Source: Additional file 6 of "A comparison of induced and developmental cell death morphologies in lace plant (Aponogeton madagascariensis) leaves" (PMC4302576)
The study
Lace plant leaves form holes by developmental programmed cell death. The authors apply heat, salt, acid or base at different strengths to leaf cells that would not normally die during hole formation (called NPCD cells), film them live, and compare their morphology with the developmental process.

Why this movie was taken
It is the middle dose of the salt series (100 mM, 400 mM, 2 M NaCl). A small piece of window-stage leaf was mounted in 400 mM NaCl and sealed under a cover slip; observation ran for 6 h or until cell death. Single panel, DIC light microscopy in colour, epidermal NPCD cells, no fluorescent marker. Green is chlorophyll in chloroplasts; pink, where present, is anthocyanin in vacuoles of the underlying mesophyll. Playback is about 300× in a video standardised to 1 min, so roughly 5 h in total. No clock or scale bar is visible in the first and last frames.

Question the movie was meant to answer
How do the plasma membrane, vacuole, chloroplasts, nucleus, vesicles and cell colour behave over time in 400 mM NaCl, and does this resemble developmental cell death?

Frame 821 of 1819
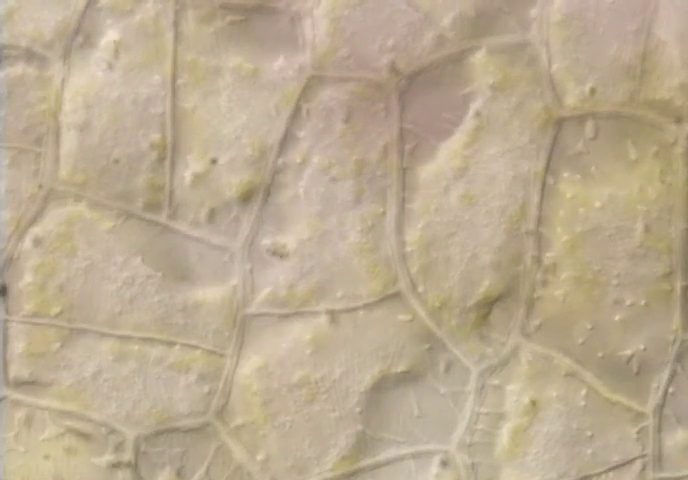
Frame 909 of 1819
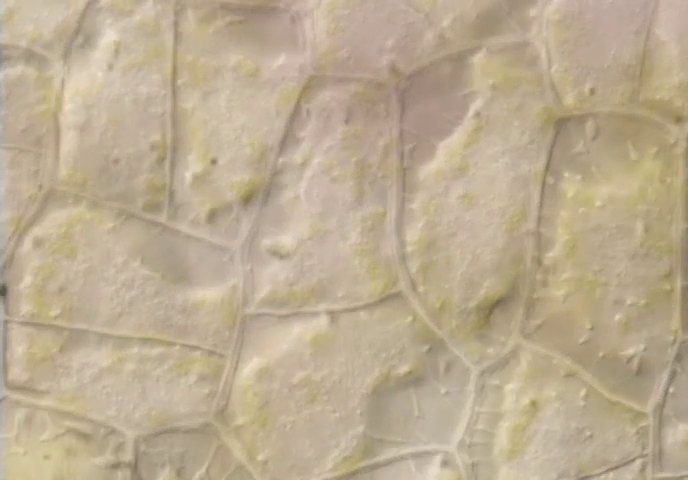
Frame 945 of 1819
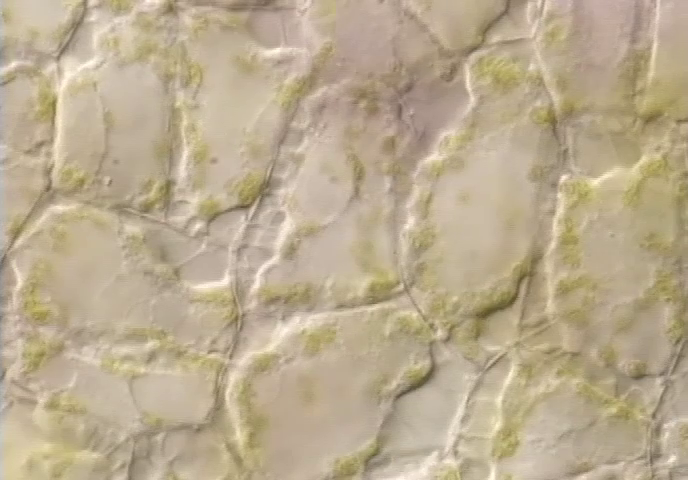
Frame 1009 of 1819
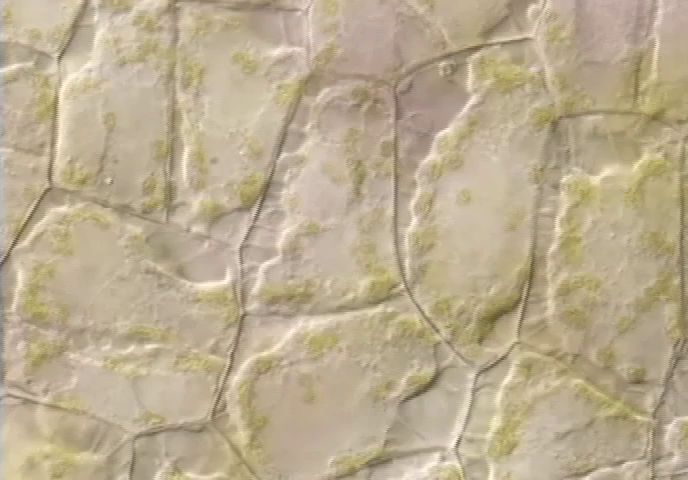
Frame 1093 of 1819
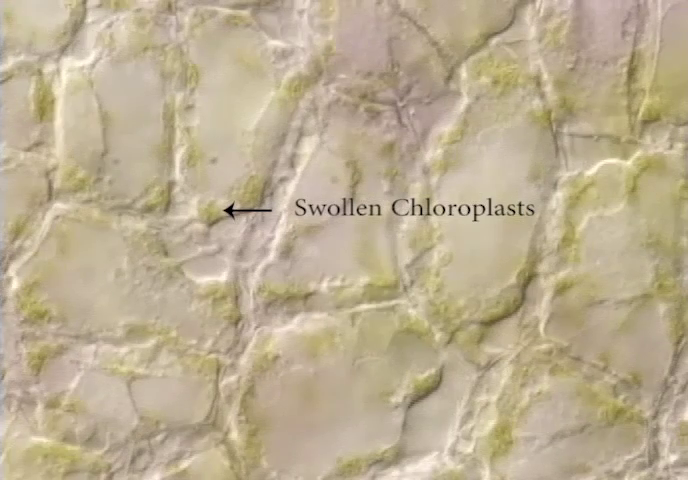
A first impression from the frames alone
Protoplasts re-expand after about 2.3 h in an unchanged 400 mM bath, each cell and each cell end on its own schedule. Frames: after a long plateau the vacated spaces narrow. The neighbour's lower tip refills by about frame 1093, its upper end only later (about 1217-1450), and the right-hand cell sends a smooth dome into its gap at about 1093-1200. Knowledge: re-expansion at constant external osmolarity needs internal solute gain. Inference: Na+ and Cl- entry is the simplest source. Because two ends of one protoplast share one vacuole pressure (unless it is subdivided), the end-to-end delay points to local differences in wall anchorage, cortical stiffness or internal compartments as well as solute uptake. Focus drift limits exact sizes, but comparisons at similar depth were consistent.

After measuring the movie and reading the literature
Salt-shrunken leaf cells swell again before dying
In one movie of leaf cells shrunken by 400 mM salt, the cells followed slowly swell back toward their walls after about two hours, and in the one cell measured at both ends the two ends start together; later, smooth domes push into the remaining gaps in two cells.

The tests that would show the cause - an ion dye, a membrane marker, volumes and a sorbitol control - cannot be run on this movie, so what follows separates what is seen from what is inferred. There is one movie at this dose and I followed three cells.

Seen. In 400 mM NaCl the living contents shrink from the wall early, then hold still for well over an hour. I aligned the movie on the walls and followed edges. In 2 of 2 cells with fits, all 4 edges are flat to about frame 650-700 and then move 15-50 pixels toward the wall, while a wall control stays within about 3 pixels to frame 1000 (up to 7 later). Focus is reset about ten times, but wall-focused frames show the same narrowing. The re-expansion is real.

The claim that each end runs on its own schedule fails in the 1 cell tested: fitted onsets are frames 681-786 at the bottom and 657-781 at the top. The bottom seems to refill first because its gap is small; the upper gap is still partly open at frame 1389. The lower cell starts later than the neighbour, but a refocus lies between, so that lag is only suggestive.

The dome in the right cell is real: after a creep it jumps about 22 pixels in 5-6 minutes, while a second contour inside it stays still. The lower cell sends out two more domes beside a chloroplast clump that stays put. Not all evidence makes these a separate event: only one of three is clearly faster than the slow swelling, one is no faster, one continues from where the slow edge had arrived, and the inner contour is seen in one dome only, possibly at another depth.

Inferred. The chamber was sealed, so salt entry is the simplest source of the slow swelling; one chloroplast rounds up and pales around its start. Against a simple account, 2 M salt hardly gave re-expansion, 0 of 2 gaps. Water and 100 mM have no gaps and cannot test it. The domes may be local membrane yielding, cap plasmolysis or the vacuole bulging out; this is undecided.

The paper reports vacuolar swelling before death and swollen chloroplasts; in the passages read I found nothing on the gap closing or the domes, and Figure 3 has only start and death. Salt-driven swelling of plasmolysed cells is a known kind (PMC4844282). I rate this a new case of a known kind, worth testing with a tonoplast marker and a sorbitol control.

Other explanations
1. Focus drift: rejected as the main cause (wall control within 3 px to frame 1000, wall-focused frames agree), about 5%; it limits small steps, exact onsets and the between-cell lag. 2. Bath dilution by lysing cells: swelling precedes visible lysis and the chamber is sealed, about 10%. 3. Compatible-solute synthesis or active vacuolar Na+ storage (the paper cites this for 100 mM): not separable here, about 20% as main cause. 4. Different wall anchorage or subdivided vacuole causing an end-to-end delay (first reader): no delay found in the 1 cell tested, so not needed; anchorage may still set where domes appear (untested). 5. Cap plasmolysis (ions pass the plasma membrane but not the tonoplast, so cytoplasm swells): fits the fixed inner contour in 1 of 3 domes; against, the dome is optically empty, the contour is not shown to be tonoplast, and it becomes visible only after the 1093 refocus so may lie at another depth; about 35% for the right cell. 6. Tonoplast bulging through a failed plasma membrane: also fits a thin line leaving an old edge; about 30%.

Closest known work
Nearest opened: PMC4302576 (source), same movie; reports vacuolar swelling before death and swollen chloroplasts in 400 mM. Left as new: the refilling of the plasmolysis gap, common onset at two ends (1 cell) and the domes. Nearest for mechanism, PMC4844282 (opened, passages): plasmolysis cycle in Arabidopsis in mannitol; states that potassium salts swell the cytoplasm so tonoplast and plasma membrane can be told apart (cap plasmolysis); differs in osmoticum and in having a deplasmolysis step. PMC5853952 (opened, passages): volume recovery on deplasmolysis with ER imaging; no spontaneous return in salt in those passages. PMC13114152 (opened, passages): tobacco cells in 50-150 mM NaCl, plasmolysis reversible at low dose, severe at high; no boundary tracking in those passages. PMC7238208 (opened): nothing relevant found. PMC4395349 (abstract only): blebs after hyperosmotic cryoprotectant stress. PMC3466136 (opening only): lace plant developmental death.

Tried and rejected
Came out against: end-to-end delay in the neighbour (five lines per end, 0 of 1 cell); the idea that all domes are fast (1 of 3 clearly, 1 moderately, 1 not; a check against); re-expansion in 2 M (0 of 2 gaps). Rejected: focus artefact for the whole effect. Discarded: automatic dome track after about frame 1170 (dome read from the kymograph); positions after frame 1393. Not measured: chloroplast size (one chloroplast viewed, later frames hidden by the label), protoplast volume, untracked cells. Eight literature searches plus one on blebbing gave PMC4844282 as the only direct hit; older non-open literature could not be searched.

